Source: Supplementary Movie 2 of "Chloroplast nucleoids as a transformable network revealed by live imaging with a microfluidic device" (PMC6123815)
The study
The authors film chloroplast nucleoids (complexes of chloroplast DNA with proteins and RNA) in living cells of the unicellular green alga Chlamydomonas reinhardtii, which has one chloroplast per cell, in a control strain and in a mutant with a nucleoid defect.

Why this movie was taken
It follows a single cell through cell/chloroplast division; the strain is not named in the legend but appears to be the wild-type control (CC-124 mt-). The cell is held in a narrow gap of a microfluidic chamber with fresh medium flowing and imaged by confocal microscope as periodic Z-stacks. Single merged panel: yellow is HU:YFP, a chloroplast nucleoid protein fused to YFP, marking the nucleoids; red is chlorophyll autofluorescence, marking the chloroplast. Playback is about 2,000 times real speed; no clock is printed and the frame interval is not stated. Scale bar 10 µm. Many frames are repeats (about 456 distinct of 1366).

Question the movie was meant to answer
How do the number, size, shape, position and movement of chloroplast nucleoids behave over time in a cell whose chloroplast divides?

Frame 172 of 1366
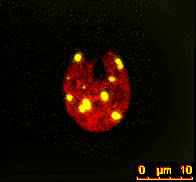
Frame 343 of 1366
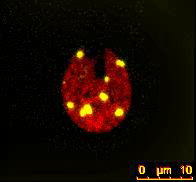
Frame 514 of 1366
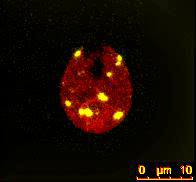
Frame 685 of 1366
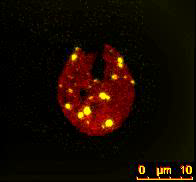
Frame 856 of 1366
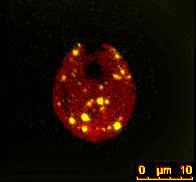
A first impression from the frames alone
A bright line joins the two basal nucleoids before small HU:YFP bodies appear along the same path. Around frames 391 to 514 a narrow streak, brighter than the nearby chloroplast, runs from the largest basal nucleoid to its partner. It looks mainly like chlorophyll signal, perhaps with weak HU:YFP. From about 586 small HU:YFP bodies lie in this corridor, and later the nucleoids ring the dim patch next to it. The notes do not describe this streak. It could be a thylakoid bundle or pyrenoid-associated membrane that guides DNA strands, or a thin DNA-protein bridge below clear YFP detection. A membrane track laid down before dispersal would be an unexpected way to place nucleoids.

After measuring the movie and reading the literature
Bright line is chlorophyll beside a dim patch
In the one cell filmed, the bright line between two clumps of chloroplast DNA is a real, long-lasting strip of green-pigment signal at the edge of a dim spot that is probably the pyrenoid, and one small DNA body later settles beside it, which is too little to show that the strip guides DNA.

A Chlamydomonas cell has one cup-shaped chloroplast with a pyrenoid, a Rubisco-rich body, near its base. The question was whether a bright line joining two basal nucleoids is a track on which DNA later spreads. The decisive tests, a pyrenoid or thylakoid marker and the Z-stack, cannot be run on this compressed movie, and everything below comes from one cell.

The line is real. With yellow subtracted, chlorophyll is 160 at its crest against 84 and 91 on either side, and the crest beats both sides in 54 of 54 kept frames from 352-514. Its slight YFP excess is no more than in a control gap without such a line. Of three control pairs seen, two lack a comparable ridge; a third, BE, has a weaker, broader one, so the feature is not wholly unique.

The description needs correcting. The line bows about 0.8 um off the straight path. It is present by frame 180 and fades during dispersal, faster than the bright base. It borders a dim spot: chlorophyll rises outward in 8 of 8 directions with usable data, although a true crest is resolved in only 2 of 12. The movie alone thus shows an edge, not a closed ring, and a second dim area outside the strip helps make it look like a line. The authors' chlorophyll-only panels of this cell show a rounded dark spot with a bright edge, clearly at -8:00 and faintly at -4:00. I think this is thylakoid at the pyrenoid edge, about 70%; the pyrenoid identity is inferred from position, size and known anatomy.

Guidance is not supported. One body, not a row, is detected from frame 526, stays mid-corridor and brightens. Points for a track: the strip comes first, a faint smear from nucleoid A precedes the body, 39 of 218 punctum detections fall in 1.8% of tested pixels there, and puncta prefer brighter chlorophyll. But the 39 are essentially one body seen repeatedly; it lies about 0.4 um off the crest, a borderline shift; puncta do not rise steadily with ridge strength; and bodies arise elsewhere without such a line.

None of three other movies opened offers a usable case. The paper shows the ring in Fig. 2a without comment and already proposes invisible fibres between nucleoids. Thylakoids round the pyrenoid and nucleoids associated with thylakoids are known. What remains is one body beside one patch: a lead, not a finding.

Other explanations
1. Ordinary chloroplast left between two non-pyrenoid holes (starch or stroma): about 17%. For: a second hole outside the strip; mottled chlorophyll; a weaker maximum in pair BE too. Against: rounded, bright-edged spot in Fig. 2a.
2. Membrane track guiding DNA between A and B: about 6%. For: the strip precedes the body; a faint smear runs from A before the body brightens; 39 of 218 detections lie in 1.8% of tested pixels there; puncta are commoner in bright chlorophyll (0.19-0.20 per px in the top two fifths against 0.03 in the lowest). Against: effectively one body; it stays mid-corridor rather than travelling after detection; it is about 0.4 um off the crest, a borderline shift; the strip fades during dispersal; bodies arise elsewhere with no such streak; puncta do not rise steadily with ridge strength (0.010, 0.118, 0.165, 0.102, 0.189, 0.135 per px).
3. DNA-protein bridge as cause of the bright line: about 3%. Its YFP excess is no greater than in control pair BC. An additional invisible fibre cannot be excluded.
4. Compression smear or depth overlap: about 4%. Against smear: 54 of 54 frames, follows the nucleoids, and Fig. 2a chlorophyll alone. Depth overlap cannot be tested.

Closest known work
Nearest: PMC6123815 (source, opened): same cell, particle dispersal and hidden-fibre model; ring visible but uncommented.
PMC4292175 (opened passages): Chlamydomonas cryo-tomography; pyrenoid, starch sheath, then thylakoids, with tubules entering. Same membrane layout; the passages read do not concern nucleoids.
PMC10473226 (opened passages): pyrenoid review, 1-2 um. Same structure; the passages read do not place nucleoids.
PMC5826530 (opened passages): pyrenoid proteomics; a proposed pyrenoid role in genome maintenance and expression is mentioned. No live imaging in what was read.
PMC13086578 (opened passages): live pyrenoid dissolution at division with chlorophyll; no HU:YFP in what was read.
PMC2923531 (opened passages): Arabidopsis nucleoids associated with thylakoids and YlmG puncta, networks at division. Closest to membrane placement; other organism, no live tracking.
Left as new: only that, in this one cell, one new HU:YFP body settles beside the patch edge.

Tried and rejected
Straight A-B line (ridge is bowed 4-5 px). YFP bridge (excess like control pair BC). Control pairs: BC and AC lack a comparable ridge, BE has a weaker, broader one, AD not seen in the cut printout. Onset at 391 (already there by 180). Chlorophyll or ridge strength as predictor of puncta: positive for brightness, not steady for ridge; repeated frames of persistent bodies are not independent and areas round large nucleoids were excluded. Whole-cell ridge ranking (corridor maximum included pixels beside nucleoids, so biased; not used). Radial YFP round the dim centre (contaminated by nucleoid A; not used). Other movies: 0 of 3 usable.

